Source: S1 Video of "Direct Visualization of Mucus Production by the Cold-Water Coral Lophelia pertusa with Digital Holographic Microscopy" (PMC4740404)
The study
The authors keep small living coral fragments in flow-through seawater chambers (about 7.5 °C) and image them, unstained, by digital holographic microscopy before and after different stimuli: suspended particles, live Artemia nauplii as food, or exposure to air.

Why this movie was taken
It belongs to the suspended-particle treatment. Activated charcoal (average grain about 30 µm) was added gently by pipette close to the coral. The view is along the theca (outer wall) of a polyp; the mouth area lies towards the upper edge and the base towards the lower edge. Single greyscale panel, red LED light (630 nm), 4x objective, field about 1.6 x 1.6 mm. In this imaging the polyp is opaque and dark, and seawater is light. There is no fluorescent marker. Whether this is the raw hologram or the light intensity image is not stated. Captured at 1 frame per s, shown at 2x speed; about 29 distinct frames. No printed clock or scale bar; time since charcoal addition not given.

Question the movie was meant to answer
What happens over time to charcoal particles near the polyp wall, and if they move, how and in which direction?

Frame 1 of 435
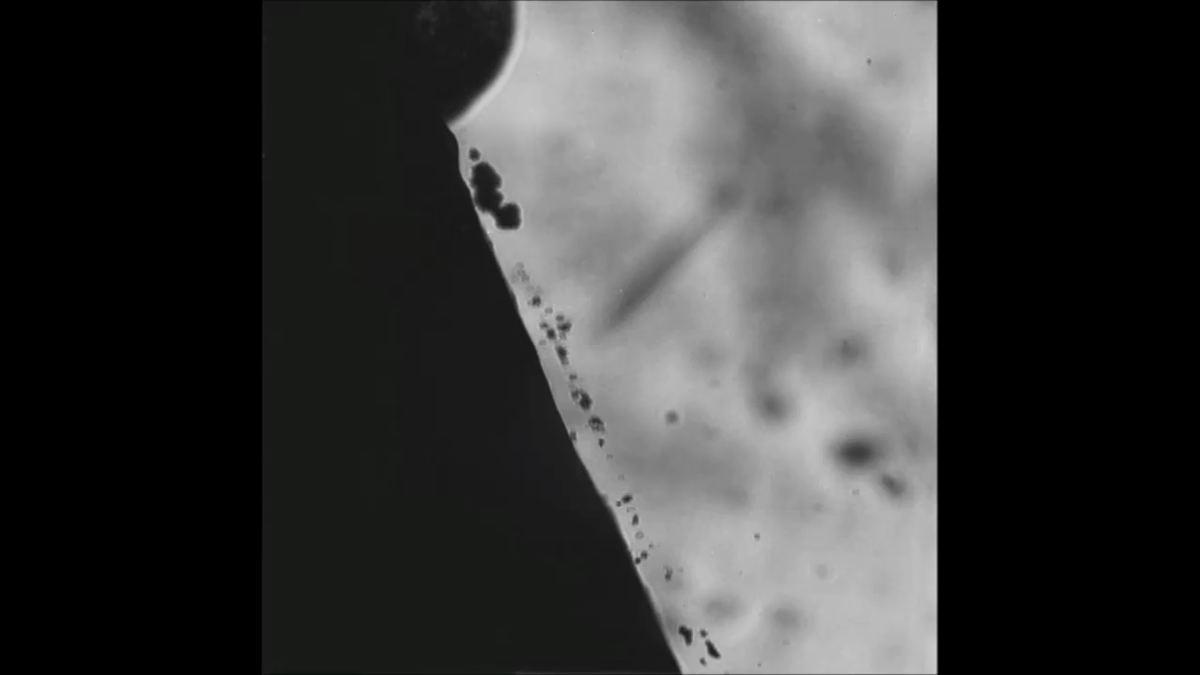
A living *Lophelia pertusa* polyp is seen side-on along its theca, the aragonite outer wall, which makes the polyp opaque. In this species a thin living tissue covers the outer skeleton near the calyx, and tissue-covered skeleton stays clear of settling particles in the laboratory while bare skeleton collects them (PMC8863230). From work on corals generally, the seawater-facing epidermis bears cilia under a mucus layer (PMC7960582): mucus traps settling grains, and cilia, water flow or gravity can carry the load away. This matters because the coral has no algal symbionts, feeds by catching food from the water, and its tissue can be smothered by sediment. The charcoal, inedible and dark, tests whether the polyp clears such particles, and whether they travel toward the mouth, toward the base or off into the water.

At this moment, charcoal already lines the wall. Grains form a loose file following its slope, many standing a few tens of micrometres off the opaque edge rather than touching it, as if held in a transparent layer, probably mucus, although thin tissue or a near-wall water layer could look the same. Near the oral end, grains have joined into a clump roughly 190 µm long, its near edge within about 10 µm of the wall. It is far larger than a single 30 µm grain, which suggests binding, perhaps before it reached the coral. The rounded body above is probably soft oral tissue or a tentacle. One frame cannot show transport.

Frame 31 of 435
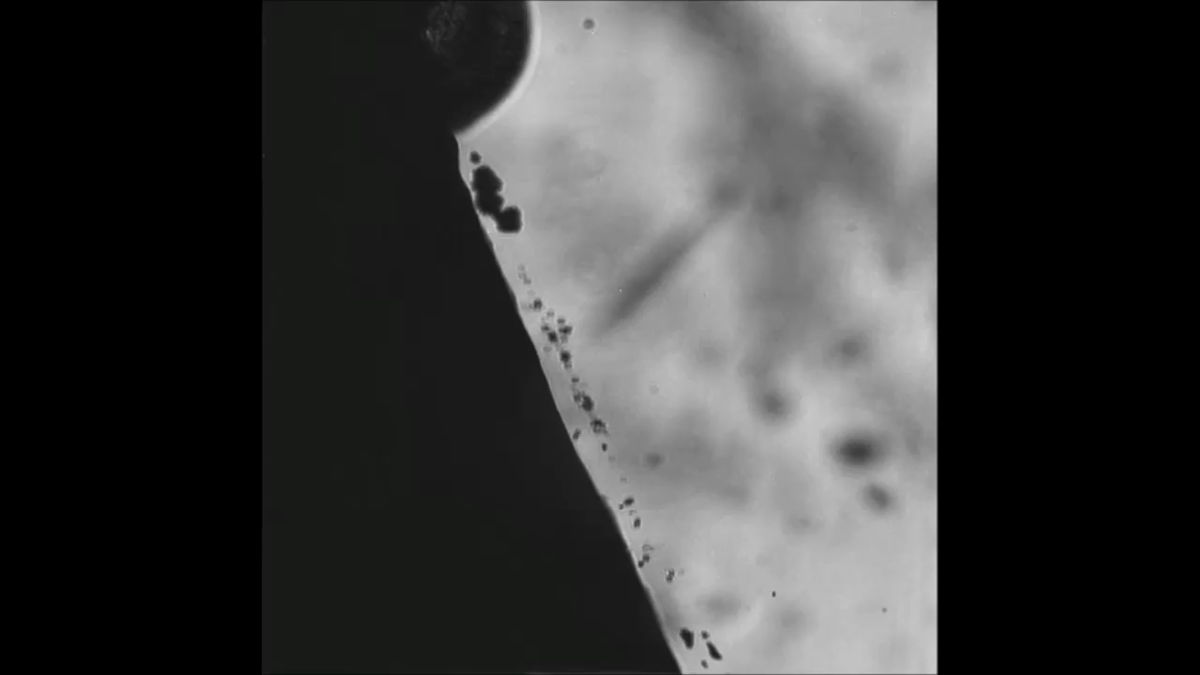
The charcoal along the theca is creeping toward the base as a nearly coherent load, which strengthens the idea that mucus binds it. Over about 2 s, the large clump and the grains below it each advance roughly 5–10 µm along a wall whose outline stays put, while keeping almost the same spacing. Grains loose in the water move past at about 50–110 µm/s, more than ten times faster, so the wall-side charcoal is not simply falling freely. Probably a viscous mucus layer carries it, pushed by epidermal cilia or sagging under gravity. Because the free grains also head baseward, direction alone cannot separate these, and slow flow close to the wall remains possible.

The rounded oral body also bulges outward and toward the clump by about 40 µm, almost entirely in the second half of the interval. This suggests soft tissue extending or bending, probably by muscle acting on its fluid-filled interior; whether charcoal triggered it is unclear. It does not touch the clump.

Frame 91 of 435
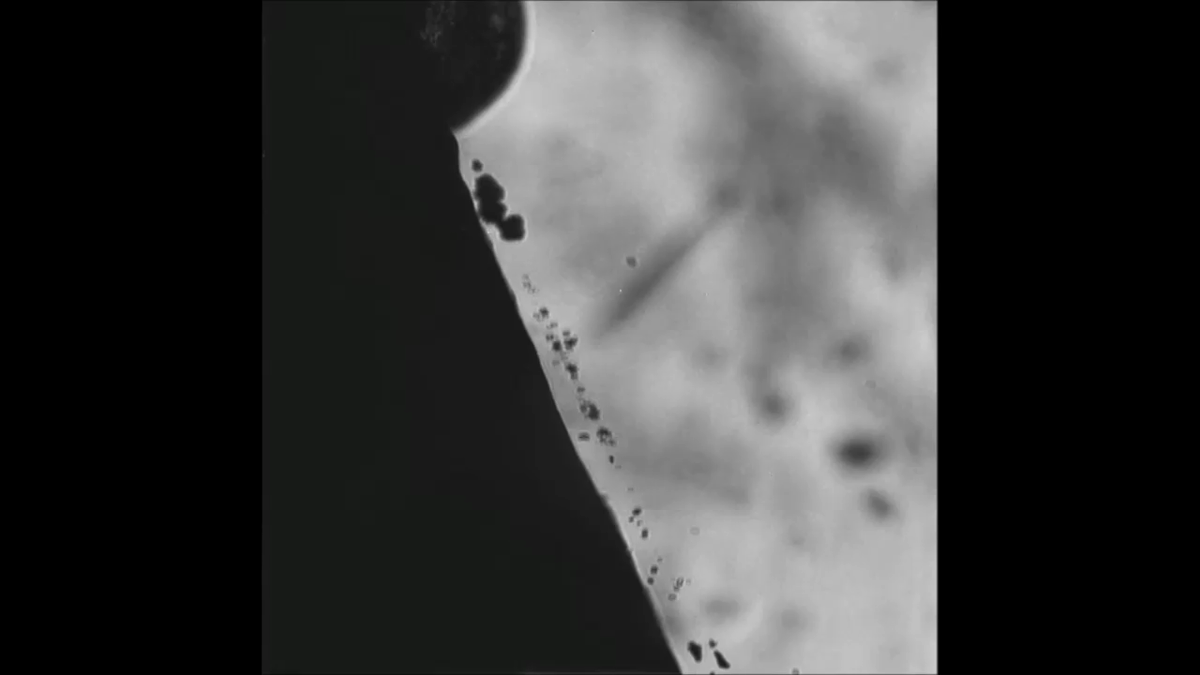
The charcoal load keeps slipping toward the base, but it moves in a surge rather than at a steady rate. Most of this 4 s advance comes in about the first second, after which the clump nearly stalls. The load also stretches: the clump shifts roughly 20 µm while grains nearest the base shift 30–40 µm, so whatever holds them yields, as soft mucus would, although uneven near-wall flow would do the same. One grain close to the wall turns as it lags behind its outer neighbours, which suggests shear.

Two loose grains in the water also slow by about a third, one from roughly 165 to 115 µm/s. A fading pulse of water movement could therefore explain part of the surge, which weakens the case for a steady ciliary conveyor without excluding cilia. The oral body, which bulged just beforehand, now draws back slightly; its movement may have stirred the water, or the same pulse may have pushed it.

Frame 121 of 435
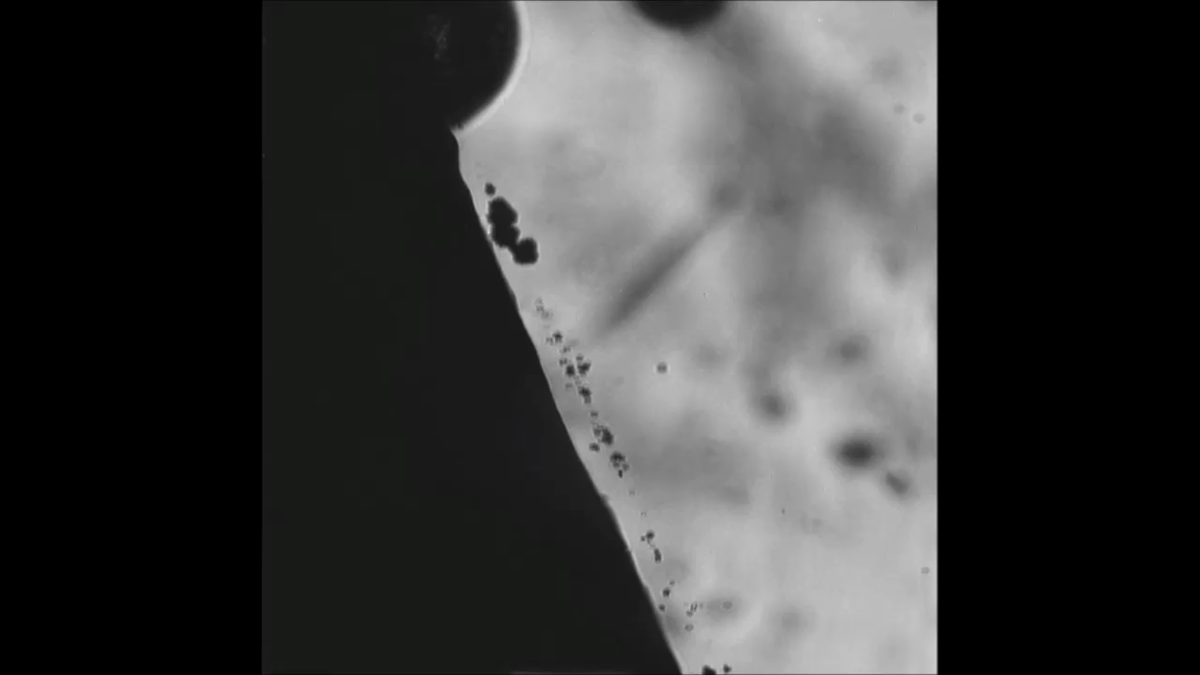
The polyp's wall-side charcoal now slides baseward faster and as one unit. Over 2 s the clump and the file below each advance about 65 µm, roughly 20 µm in the first second and 45 µm in the second. The stretching seen earlier has nearly stopped, and the leading grains are leaving view toward the base, with almost none following behind the clump. Loose grains in the water also quicken as the slide begins: one rises from about 115 to 150 µm/s and another from about 75 to 95 µm/s. In the faster second, however, the first drops back to about 115 and the other merely holds. A pulse of water may therefore have helped start this surge but does not account for its peak. Cilia pushing a mucus strand, or mucus sticking and then slipping under gravity, could supply the rest. One grain nearer the wall moves only about half as far, so the strand probably shears over slower material beneath.

The oral body retracts by about 20 µm during the faster second, while a rounded body, probably a tentacle, enters beyond it. Soft-tissue movement may be tugging the mucus, but coincidence is equally possible.

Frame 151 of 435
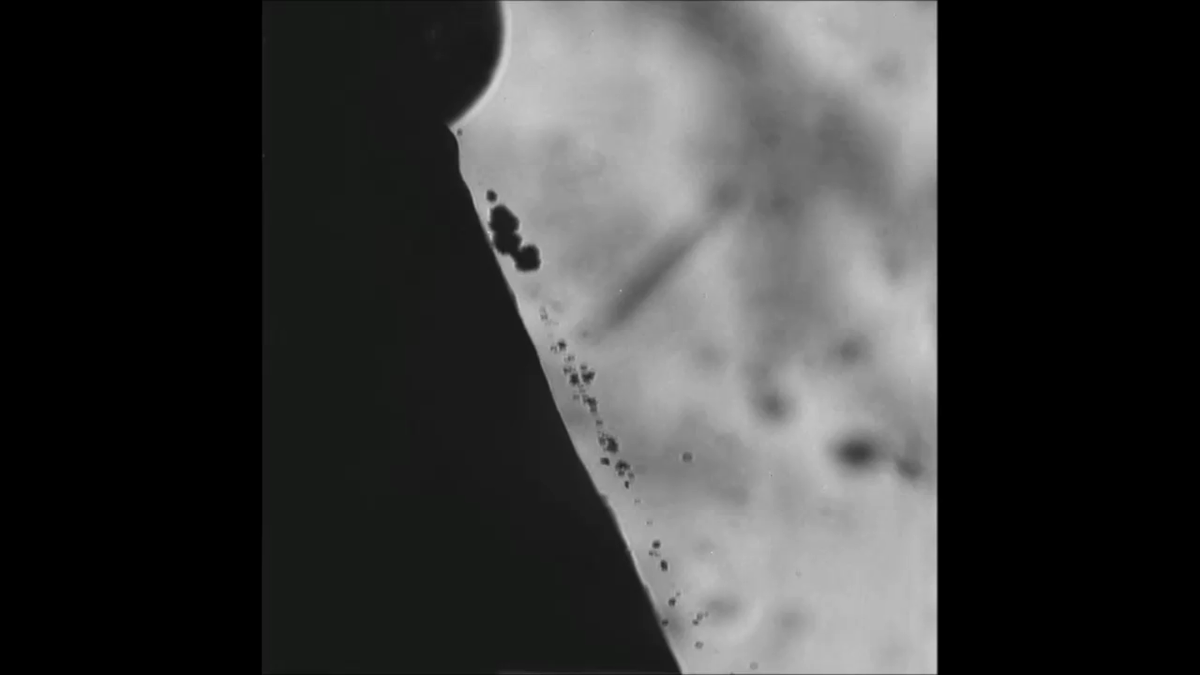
The polyp's charcoal load has fallen back to a creep, so the fast slide was another surge. The clump advances only about 12 µm in the first second and 6 µm in the next, down from roughly 45 µm, while most grains below it move 20–30 µm in all. Loose grains in the water disagree: one keeps a steady 110 µm/s or so, while two others slow by roughly a fifth. Waning flow may contribute, but it is a small change beside the strand's braking by more than four-fifths. The grain nearer the wall, which had lagged, now keeps about 22 µm/s and gains on the slowed strand. Material close to the theca is therefore not braking with it, so the strand's grip or drive has changed on its own. Mucus that sticks and slips over the epidermis fits, with cilia or gravity supplying the pull; a uniform ciliary conveyor fits poorly unless beating or grip varies.

The oral body keeps retracting, by about 40 µm, as the load slows. This weakens my suggestion that soft-tissue movement was tugging the mucus. The probable tentacle also leaves view. A small grain now shows where oral tissue meets theca, newly uncovered or just arrived, so the oral margin may still be shedding charcoal onto the wall.

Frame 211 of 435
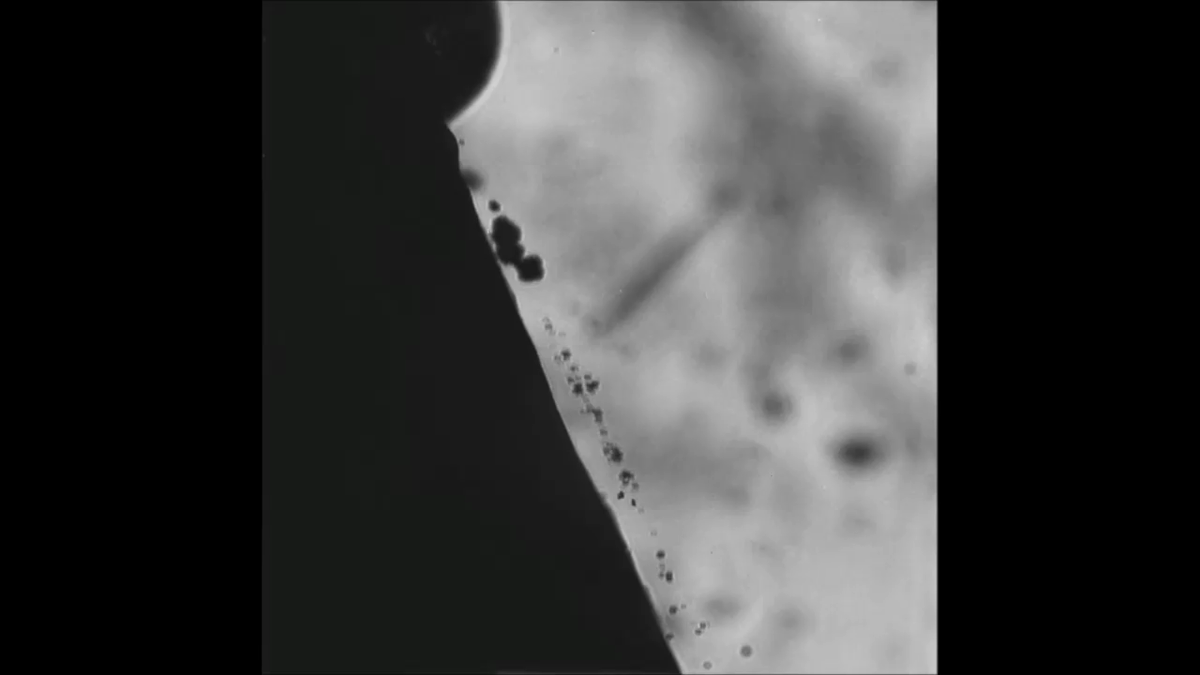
The polyp's wall-side charcoal settles into a steady baseward creep, and grains keep coming down from the oral side. Over 4 s, the clump and much of the file below shift about 20–30 µm. The small grain by the oral margin travels about 25 µm at the same pace, so transport starts close to that margin. A blurred dark mass also emerges from the silhouette above the clump and slides baseward, probably a second charcoal load at another depth. The oral body is now nearly still, so the creep does not need its movement.

The grain between the file and the wall advances roughly 90 µm at an even 20–26 µm/s and overtakes its outer neighbours, which manage only about 4–11 µm/s. It has kept this pace since the last surge ended, unaffected by the strand's braking. This weakens my suggestion of uniformly slower material beneath the strand: the near-wall layer can outrun it. Steady local ciliary drive could produce this, though a grain freed from mucus and settling slowly by the wall, or lying at another depth, could too. Free grains still fall at about 70–140 µm/s, so gravity remains a possible pull.

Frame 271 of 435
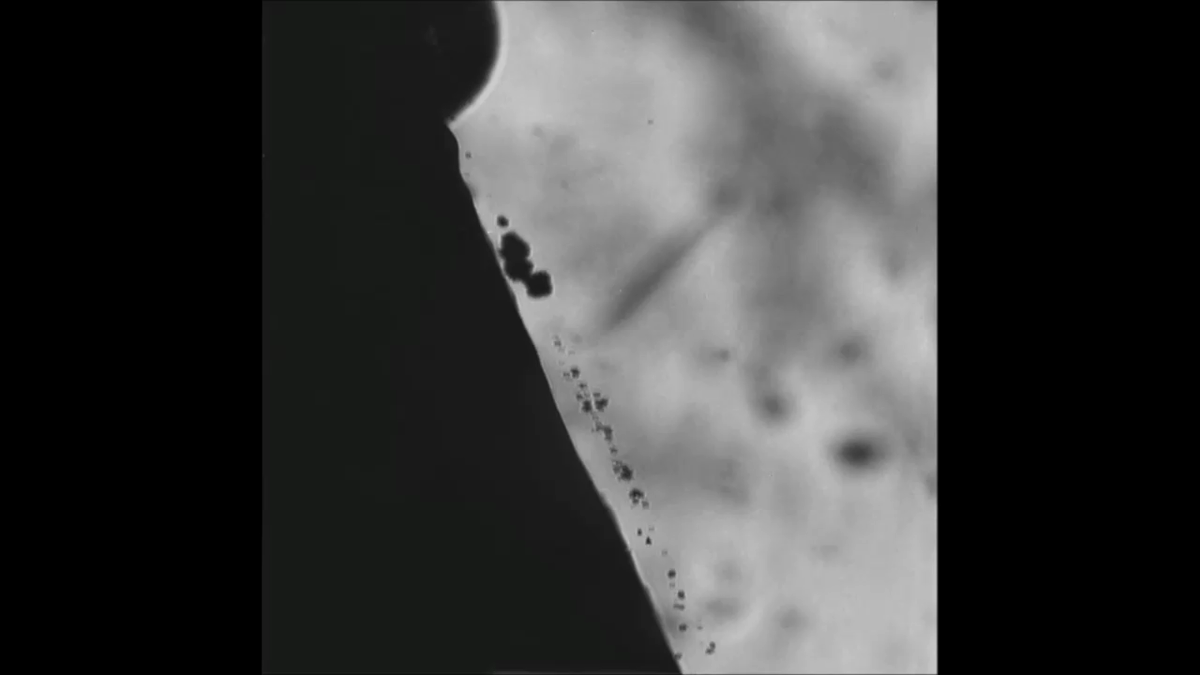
The polyp's charcoal load speeds up again without breaking apart, and the wall behind it stays nearly bare, so this stretch of theca is being cleared toward the base. The clump advances about 40 µm in 4 s, nearly half of it in the last second, so the creep I called steady still comes in pulses. The small grain near the oral margin moves about 35 µm and the basal grains 50 µm or more, so the load stretches gently, as yielding mucus would. The oral tissue stays still, again ruling it out as an obvious driver.

Two neighbouring small grains travel nearly 100 µm at an even 25 µm/s or so, twice the file's pace but far slower than the free fall seen earlier. They probably lie in a looser, watery layer driven by cilia or slow flow, although gravity could contribute. The blurred mass fades into the silhouette rather than following the clump, weakening my suggestion of a second load.

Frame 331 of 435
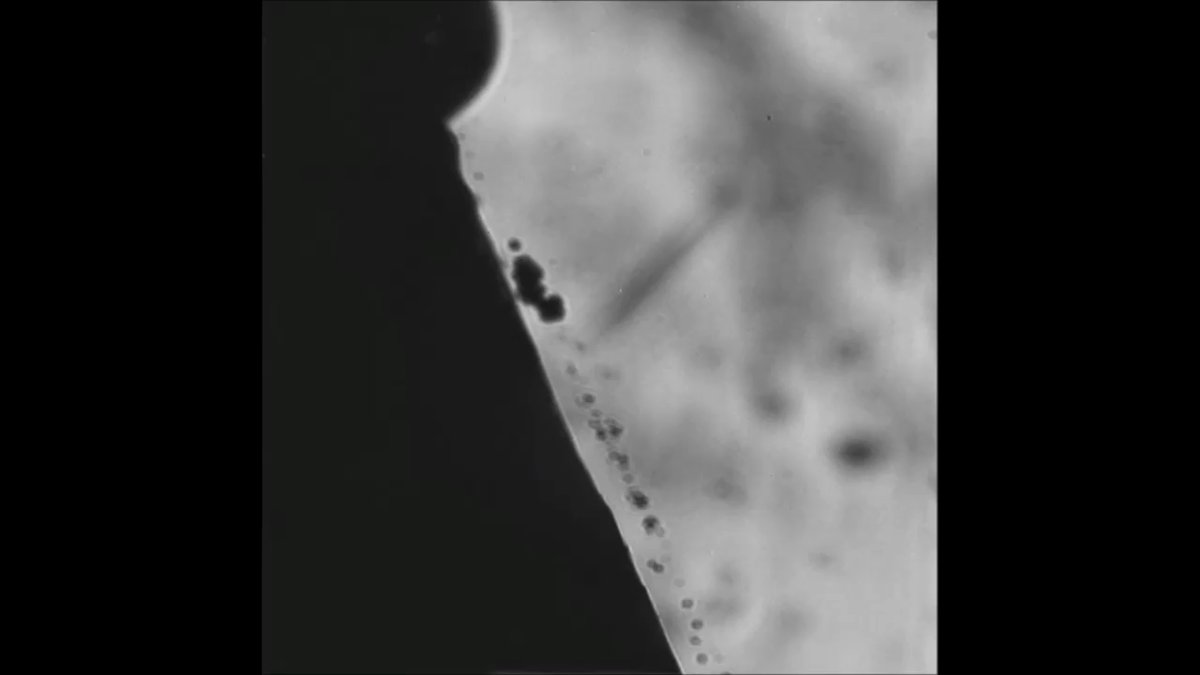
The polyp's charcoal load enters another surge, and this time nearly everything along the theca joins in. The clump moves about 65 µm baseward in 4 s, with its pace rising from roughly 10 to 25 µm/s; grains below it also about double their pace in the last second. That shared acceleration suggests a common carrier, such as a mucus sheet that grips and slips over ciliated tissue, although a pulse of near-wall flow could do the same. The advance still grades from about 55 µm near the oral margin to 80 µm toward the base, so the layer keeps stretching gently.

The two faster grains now travel about 70–80 µm, matching their neighbours, so a separate watery layer looks less likely than local slippage. Another small grain appears at the oral margin, consistent with continued delivery from there, while the oral body stays still. The grains' rounder, haloed look probably reflects a focus shift, not swelling or fusion.

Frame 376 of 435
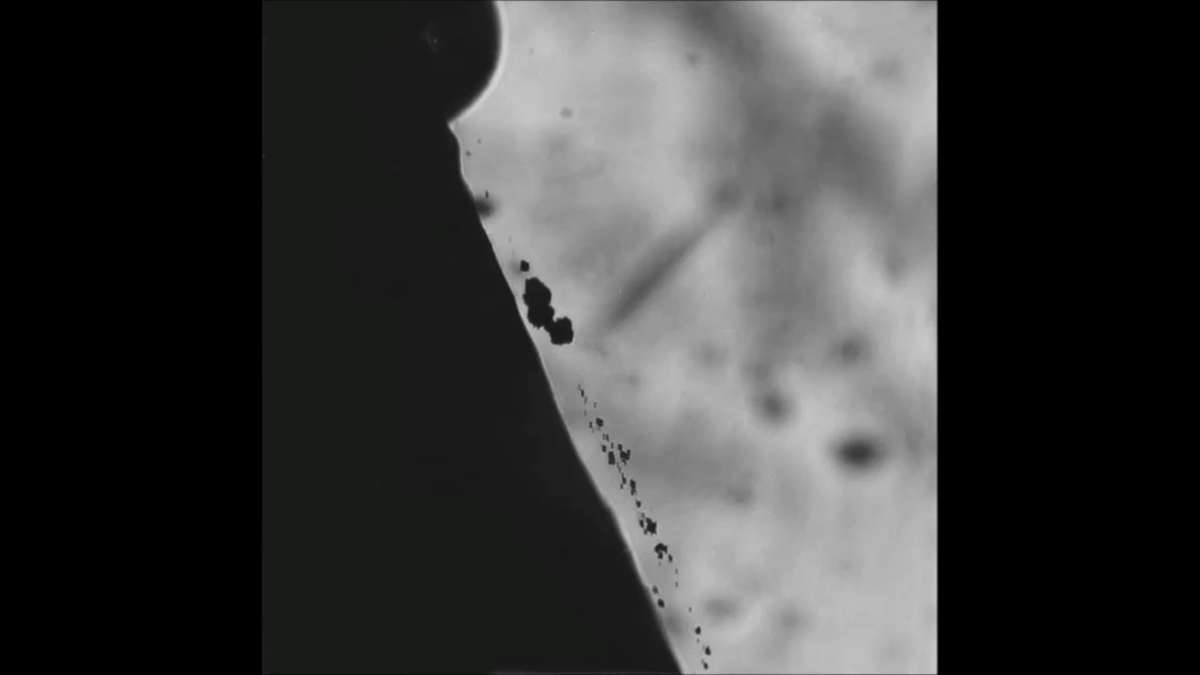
The polyp's surge breaks and then resumes, and the charcoal strand moves as one throughout. The clump creeps baseward by about 15 µm, then 10 µm, then jumps about 30 µm in the third second, for a total near 60 µm. Grains below slow and speed up with it and keep their order, so one carrier, probably sheared mucus, still fits best. The sharper focus now shows a fine dark thread running between grains in the middle of the file, the most direct sign so far that they are strung together, although tiny aligned grains could look similar. Travel grades only from about 45 µm near the oral margin to 65 µm at the base, so stretching is now slight. The oral body stays still. A loose grain dropping past it quickens from about 90 to 130 µm/s in the same second that the strand jumps, so a pulse of flow remains a real alternative to mucus gripping and slipping over the epidermis.

A blurred dark mass emerges from the wall between the oral margin and the clump, probably more charcoal at another depth, which partly revives my second-load idea. Refocusing makes the grains look smaller and sharper, so their haloes were optical and they have not broken up.

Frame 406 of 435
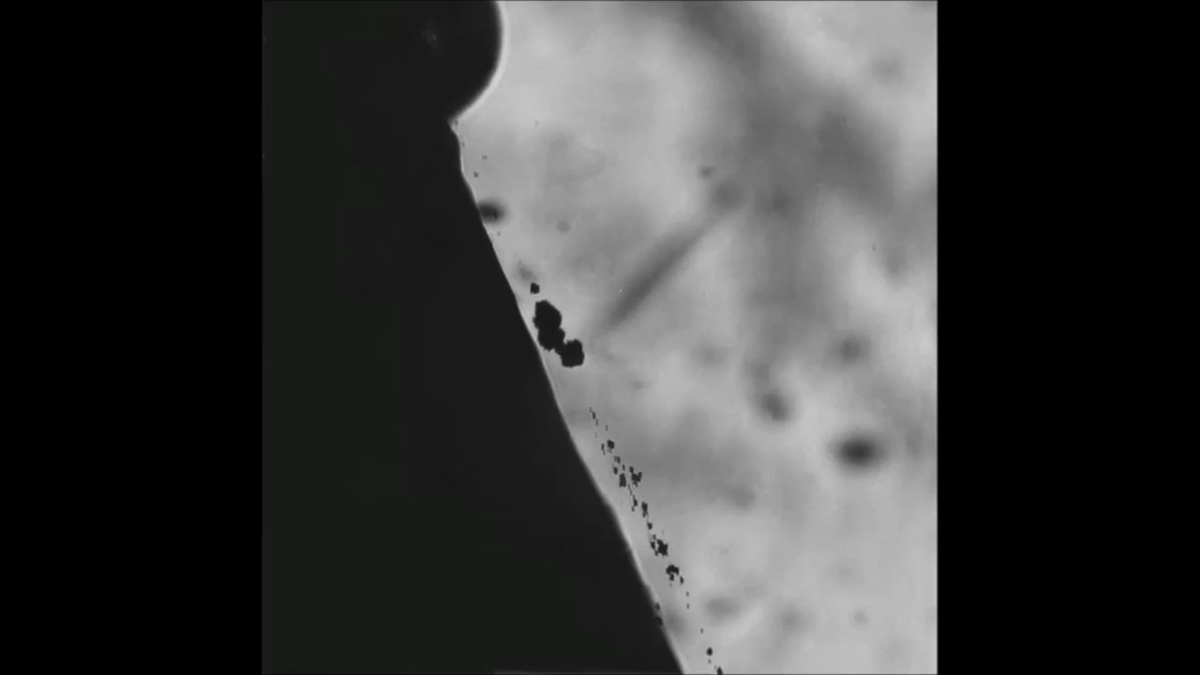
The polyp's charcoal strand finishes its surge and nearly stalls as a single body. The clump and the file down to the base all advance about 47 µm in the first second but only about 12–15 µm in the next, with spacing unchanged, so the slight stretching has stopped. Braking together over most of a millimetre fits one cohesive strand, and the fine thread between its middle grains moves along with them. The water may share in the change: two loose grains nearer the wall peak with the strand and then slow, one from about 155 to 115 µm/s and a fainter one from about 105 to 70. A third, farther out, speeds up from about 85 to 190 µm/s, so the whole chamber did not slow. A local fluctuation in near-wall flow is therefore a serious alternative to mucus gripping and slipping over the epidermis, and cilia and gravity still cannot be separated.

Small grains near the oral margin also slow, after travelling about 40–55 µm in all, and another appears behind them, so delivery continues. The blurred mass emerges further but shifts only about 15–20 µm, much less than the strand. It is therefore probably charcoal at another depth, carried separately. The oral body remains still.

